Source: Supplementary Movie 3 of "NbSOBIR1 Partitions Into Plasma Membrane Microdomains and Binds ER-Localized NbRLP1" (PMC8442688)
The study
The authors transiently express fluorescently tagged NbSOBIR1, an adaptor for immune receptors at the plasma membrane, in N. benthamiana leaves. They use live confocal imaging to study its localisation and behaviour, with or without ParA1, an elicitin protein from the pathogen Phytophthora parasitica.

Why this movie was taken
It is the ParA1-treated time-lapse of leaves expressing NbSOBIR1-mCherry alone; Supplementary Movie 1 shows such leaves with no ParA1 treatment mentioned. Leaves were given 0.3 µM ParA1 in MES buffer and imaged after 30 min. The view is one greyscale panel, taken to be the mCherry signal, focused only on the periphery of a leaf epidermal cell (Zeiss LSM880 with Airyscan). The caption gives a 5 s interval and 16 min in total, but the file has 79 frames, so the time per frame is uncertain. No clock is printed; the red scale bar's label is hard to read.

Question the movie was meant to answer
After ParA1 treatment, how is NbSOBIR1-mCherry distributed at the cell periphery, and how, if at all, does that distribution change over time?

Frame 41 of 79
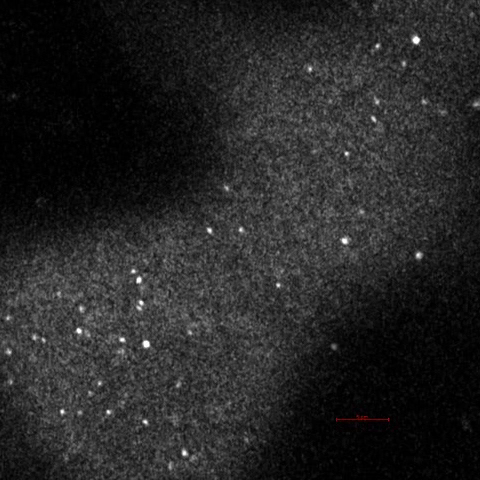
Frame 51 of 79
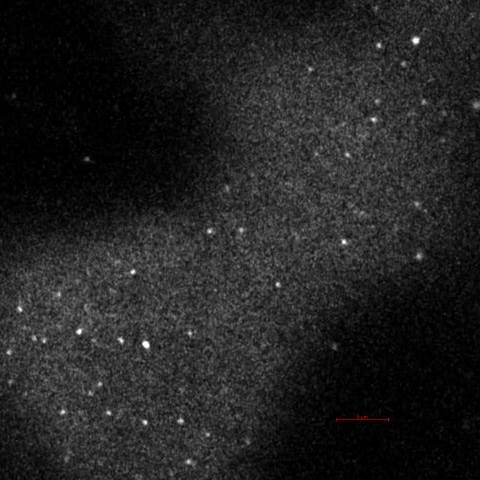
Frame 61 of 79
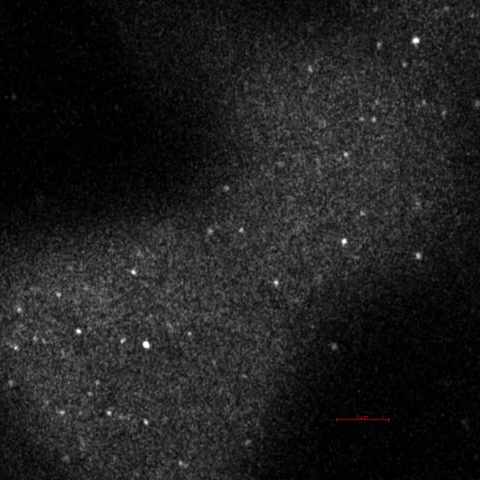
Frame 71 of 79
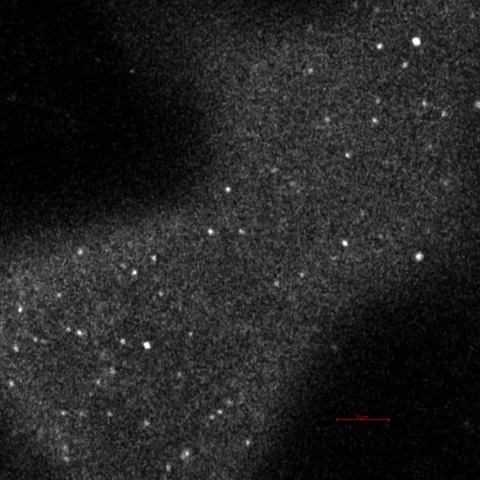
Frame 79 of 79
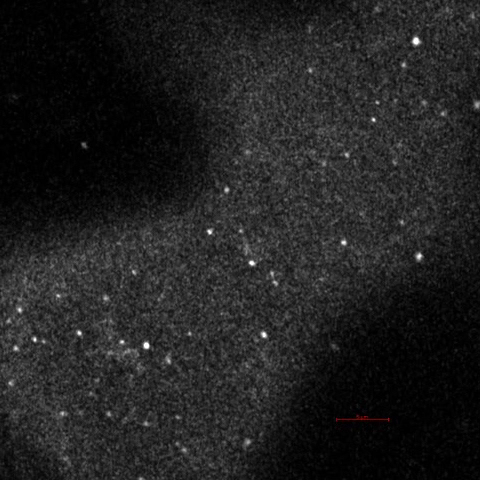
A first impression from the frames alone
Two neighbouring edge-anchored puncta shift inward in sequence, in nearly the same direction, and are held again. Seen in frames: the upper punctum holds one position from about frame 16 to 41, shifts inward by about 1.3 µm over frames 41-45, and stays there to frame 79. The notes recorded only this one. Its neighbour below stays put until frame 51, then shifts about 0.8 µm on a nearly parallel course over frames 51-54 and also holds its new place to the end. A third edge punctum farther along, and the fixed puncta in the lobe's interior, do not shift, so drift or focus alone would not explain it. Inference: both may be tethered to one cortical element, such as an actin bundle, an ER sheet or an ER-plasma membrane contact, that is remodelled or slides piece by piece. Two independent re-tethering events that happen to share a direction remain possible with n=2.

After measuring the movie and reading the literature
Two neighbouring receptor spots jump and re-anchor
In one plant cell treated with a pathogen protein, two neighbouring immune-receptor spots that had long stayed still each made one short jump, about ten frames apart and in nearly the same direction, then stayed still again; what moved them is untested.

What is seen is two events in one cell. What caused them is untested: the movie has no ER or actin marker, there is no actin disruption, and the coupling tests that could be run were negative.

After ParA1 this cell carries dozens of SOBIR1 puncta that keep one place for most of the movie: 47 dwells of at least 20 frames, against 8 in the untreated Movie 1, though one cell each. That agrees with the authors' statement that ParA1 makes microdomains more static.

Against this background, two neighbouring puncta near the cell margin do what the reader described. The upper one holds until frame 41, passes three intermediate positions and rests about 1.35 µm away from frame 45. The lower one holds until frame 51, passes two and rests about 0.78 µm away by frame 54. Directions are 38° and 33°. Each old site empties as its step starts, the new site was empty before, and brightness is kept, so each is one object that moved. The other margin punctum and the nearest interior puncta show less than 0.5 px net shift across either step, and refocusing falls at other frames. Drift and focus are excluded.

Did one element move both? For it: they are neighbours, when 19 of 780 pairs are that close, their directions match, and a faint line joins the area of their new sites in frame 55, stronger than in any of 1200 random windows. Against it: neither moves at all while the other steps, and their jitter is uncorrelated. The step lengths differ. The line appears once, after both steps, scored poorly on fixed templates, and may be a passing carrier. Puncta close to a margin mostly have room to move inward. Elsewhere, other puncta shift or creep in other directions. A rigid shared body is ruled out; piecemeal slippage on a flexible element remains possible at about 30%, and two independent re-anchorings are likelier.

The event does not repeat in 0 of 3 other movies; only Video 4 had treated, anchored puncta to test it, 15 tracks over 50 frames.

The nearest known work is the source paper: static ParA1 microdomains, and microdomains that move with the ER in untreated cells. Stable ER-PM contact puncta are also described in N. benthamiana. What is left as new is small: in-plane step-and-hold of two neighbouring static puncta under ParA1. Tracking many treated cells with an ER marker, with and without actin disruption, would settle whether neighbours step together.

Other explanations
1. Two independent re-anchoring events, sharing direction by chance or geometry (about 50%, against about 30% for a common element; the remainder undecided). FOR: n=2; negative coupling tests; puncta close to the margin mostly have room to move inward, so a 5-6° match is perhaps 3-7% likely and not vanishingly rare (inference); other puncta shift singly in other directions. AGAINST: neighbours, and such steps are rare.
2. The puncta are docked endosome/TGN-like carriers, not membrane microdomains (about 20%, a separate question from 1). FOR: mobile puncta are present, the frame-55 line may be a carrier, and the paper reads inward movement of ParA1 microdomains as endocytosis. AGAINST: they stay in plane at the same brightness for 25-35 frames afterwards. There is no marker.
3. Old punctum left and another arrived: excluded by intermediate positions and no double occupancy.
4. Drift, refocus or splice: excluded. A local height change affecting only one spot at a time is very unlikely.

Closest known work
NEAREST: PMC8442688 (opened, source). Same protein and movie; reports static ParA1 microdomains and, without ParA1, microdomain movement with the remodelling ER. Left as new: two neighbouring static puncta stepping in sequence and being held again, in one ParA1-treated cell.
PMC5100027 (opened, passages): SYT1 contacts are stable spots on relatively stationary ER in N. benthamiana, often along thick actin; contacts are more motile in syt1. Differs: tether proteins, no paired steps in the passages read.
PMC6547045 (opened, passages): FLS2-remorin BiFC puncta stable at ER junctions. Differs: artificial tether, no stepping described.
PMC5383397 (opened, passages): FLS2/BRI1 clusters rather immobile, often in chains. Differs: single-cluster displacements, no paired steps in the passages read.
PMC7337092 (opened, passages): cytoskeleton-dependent rearrangement of SYT1/SYT5 contacts under La3+. Differs: hours-scale stress.
PMC6601011, PMC11268883 (not opened): cytoskeleton/cell-wall control of nanodomain mobility; FLS2 single-particle tracking.

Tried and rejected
Drift, focus and refocus as causes: rejected. Identity swap: rejected. Systematic step search with time-shuffled null: two secure events; the count alone (3 against a 95th percentile of 2) is weak. Sub-threshold steps: small shifts in various directions, no common flow. Co-movement during the other's step and jitter correlation: none, which speaks against a rigid shared element. Frame-55 line: mixed on fixed templates, but rank 1 of 64 frames and above all 1200 random windows on a median-line test; still one frame. Carriers close to either punctum at the moment of its step: none detected. Videos 1, 2 and 4: no paired case; two '100-frame' tracks in Video 2 were scale-bar ends and were dropped. Literature searches: no report of correlated stepping of anchored receptor puncta found.

